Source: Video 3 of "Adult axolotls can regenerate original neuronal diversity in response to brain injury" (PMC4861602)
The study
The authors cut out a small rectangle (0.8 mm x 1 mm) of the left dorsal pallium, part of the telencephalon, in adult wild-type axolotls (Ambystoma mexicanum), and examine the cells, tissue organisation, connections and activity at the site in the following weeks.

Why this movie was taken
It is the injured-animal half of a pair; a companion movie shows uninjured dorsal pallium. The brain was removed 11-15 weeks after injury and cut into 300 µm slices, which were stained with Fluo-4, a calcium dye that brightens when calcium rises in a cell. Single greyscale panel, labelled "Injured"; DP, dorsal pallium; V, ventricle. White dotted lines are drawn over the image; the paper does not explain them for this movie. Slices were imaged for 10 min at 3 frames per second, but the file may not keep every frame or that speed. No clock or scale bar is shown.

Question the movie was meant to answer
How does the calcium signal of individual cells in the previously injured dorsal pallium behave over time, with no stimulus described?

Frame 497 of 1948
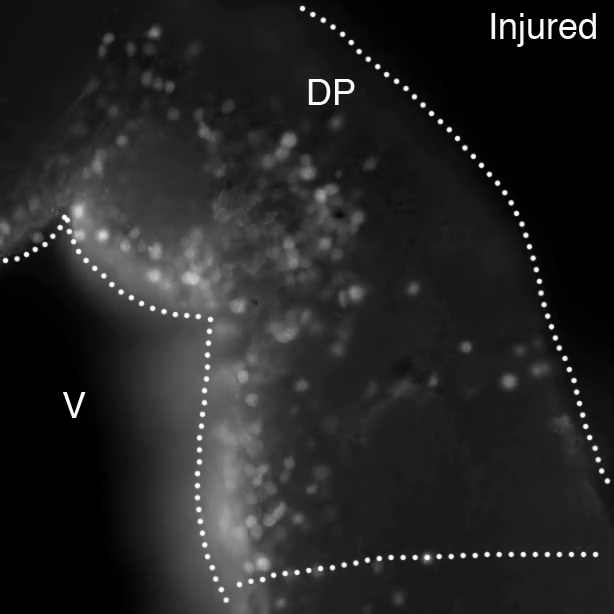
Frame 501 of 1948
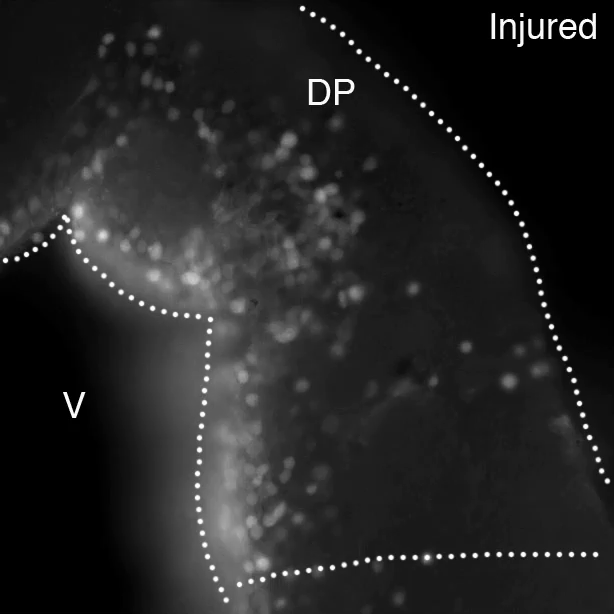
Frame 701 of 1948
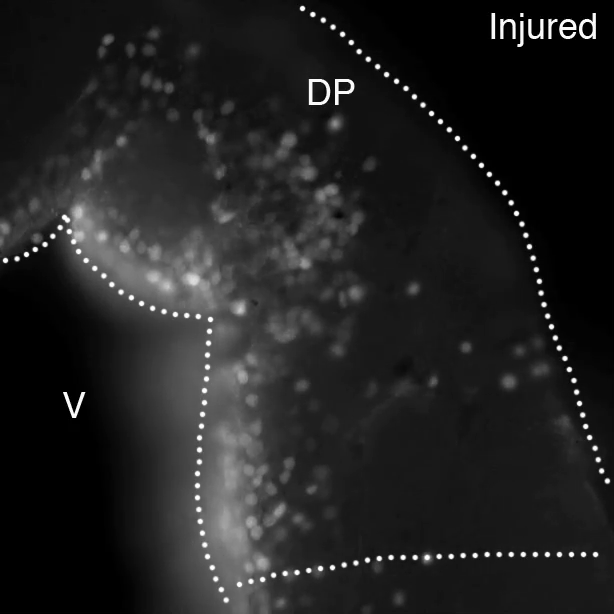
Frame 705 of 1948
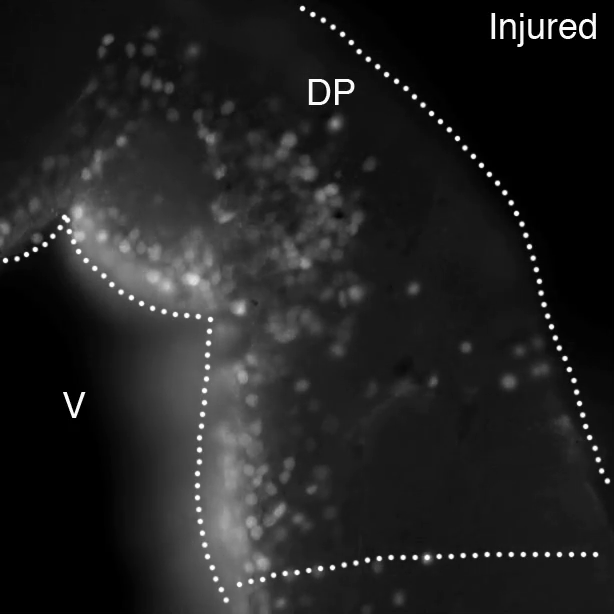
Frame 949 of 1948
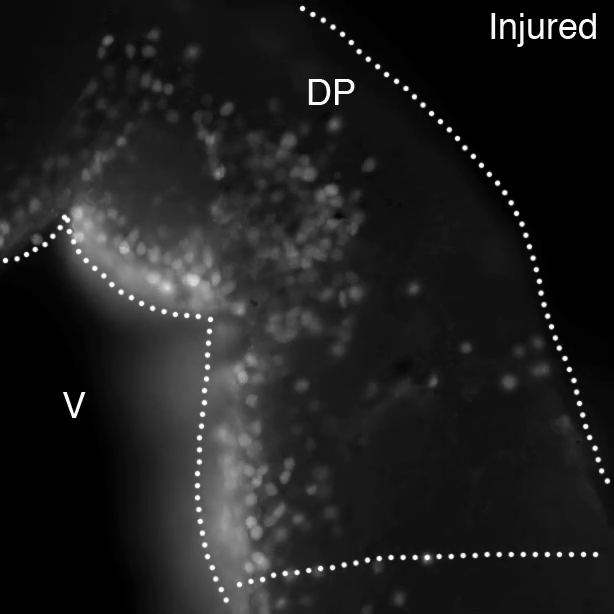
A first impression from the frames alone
A spatially bounded shared calcium rise includes the neuropil. From the notes' measurements: the patch gains about 6% within four frames, single somata 7-20%, and the lower wall and outer neuropil do not change; the contact sheets alone barely show it. Known: a rise this fast over ten somata is probably too quick for a typical glial wave. Inference: a local burst of synaptic or electrical drive confined to a small circuit. The uninjured slice's shared event spread much wider, so repaired tissue might couple over a shorter range, but that rests on one event in each.

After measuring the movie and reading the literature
One repaired patch brightens together, at least twice
In one slice of repaired axolotl brain, a small area beside the fluid cavity, mostly as a diffuse glow with some single cells, brightens abruptly twice about a minute apart, while the wall below stays nearly flat.

A small area beside the ventricle in one slice of repaired axolotl pallium brightens abruptly. What makes it do so is untested: no blocker, electrode, cell label or full-rate frame is available, and only every fourth frame could be read.

The rise is real. At frame 705 the cell-poor core gains 5.1% and the patch 4.05% over the bleaching trend, the lower wall 0.03%. Nothing moves by more than 0.02 pixel and no compression boundary falls there.

It returns. Two events are clear, 705 and 901. Their maps match better than any other pair tested with 705 (r=0.46, SD 0.066), and cell amplitudes correlate after each cell's surround is removed (r=0.63 in 56 cells, null maximum 0.42). Frame 1117 is weak, with some rise in the lower wall too. Frame 957, which I first counted, fails: 0 of 56 cells and no core rise.

The shared signal is mainly diffuse. In raw traces 20 of 56 patch and rim cells exceed 4% at 705 and 9 of 56 at 901, but only 6 and 3 stand out from their surround. So neuropil, or blurred light, carries most of it. Blur alone is less likely because soma-free core pixels fall to 0.44 of peak by 721 while the patch surround is at 0.65. Neurites in the core are an inference.

The edge is soft. The right soma field rises 0.7%, yet distant single cells are within chance.

The uninjured movie has one shared event, covering 74 of 143 tiles and 123 of 290 cells, and no local one was found. With one slice per condition and different anatomy, the idea that repair shortens coupling range cannot be tested.

The paper reports single-cell kinetics only. Its raster, apparently from this slice, has columns of coincident dots near 210 and 268 s, where the two events should fall, but its ROIs leave out nearly all of the patch and core. Its single-neuron figures show no shared events. The event is therefore partly in the source.

The best explanation is a local neuronal burst, about 70%. AMPA-dependent currents in injured pallium make synaptic drive plausible. A coupled ependymoglial event is the main rival. Local burst sites are known in culture (PMC5549760) and sparse slice-wide events in mouse cortex (PMC4603250), so this is a new case of a known kind.

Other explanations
1. Ependymoglial or electrically coupled progenitor event (about 18%). For: patch lines the ventricle; the paper's ROIs nearly all avoid it; slow patch decay and few resolved somata. Against: onset within about 1.2 s over the whole area and a fast-decaying core.
2. Shared afferent or neuromodulatory input to this territory: a version of the neuronal reading, not separable here.
3. Out-of-focus light from deeper cells (about 9%). For: wide-field imaging of a 300 µm slice; most of the signal is diffuse. Against: core and patch decay differently; surround-subtracted amplitudes correlate between events at 0.63, null maximum 0.42.
4. Focus, stage, lamp or codec step (about 3%). Against: shift at most 0.02 px, flat lower wall at 705, no compression boundary, same footprint 196 frames later.
5. The reader's comparison, that repair shortens coupling range: cannot tell. 2 clear local events in 1 injured slice against 1 slice-wide event in 1 uninjured slice, with different anatomy.

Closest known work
Nearest: PMC4861602 (source, opened): same slice, coincident dots in a raster, no comment. Left as new: the map, the neuropil-like core signal, the return of the same footprint in 2 events.
PMC5549760 (opened): network bursts in cultures start in localised recurrent communities and depend on AMPA currents. Same: local recurring sites. Differs: culture, electrodes, propagating bursts.
PMC4603250 (opened): spontaneous Up states in mouse cortical slices, 0.16-4 per min, blocked by CNQX. Same: sparse shared events in slices. Differs: mouse, field recording, no injury or calcium map.
PMC12177116 (opened): spontaneous transients in cultured axolotl telencephalic cells; passages read report no shared events.
PMC8706707 (not opened, abstract opening only): radial glial calcium activity and coupled waves in zebrafish cerebellum; the glial rival.
Ten title-and-abstract searches found no bounded recurrent burst in amphibian or regenerated pallium.

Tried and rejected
Frames 953-957 as a repeat: rejected on re-test (core 0.10%, 0 of 56 cells). Frame 1757 as a repeat: a separate spot at a compression boundary. Distant recruitment: raw right-field counts slightly above null, but surround-subtracted counts within it. The patch firing as a unit of somata: dropped, since few cells stand out from their surround. Codec, stage, focus and lamp causes rejected. Travelling front: weak spatial trend only (r=0.09 in x, -0.21 in y), and intermediate frames are not available, so untested. Local events in Video 2: none found by the scan that finds 705, 901 and 477.

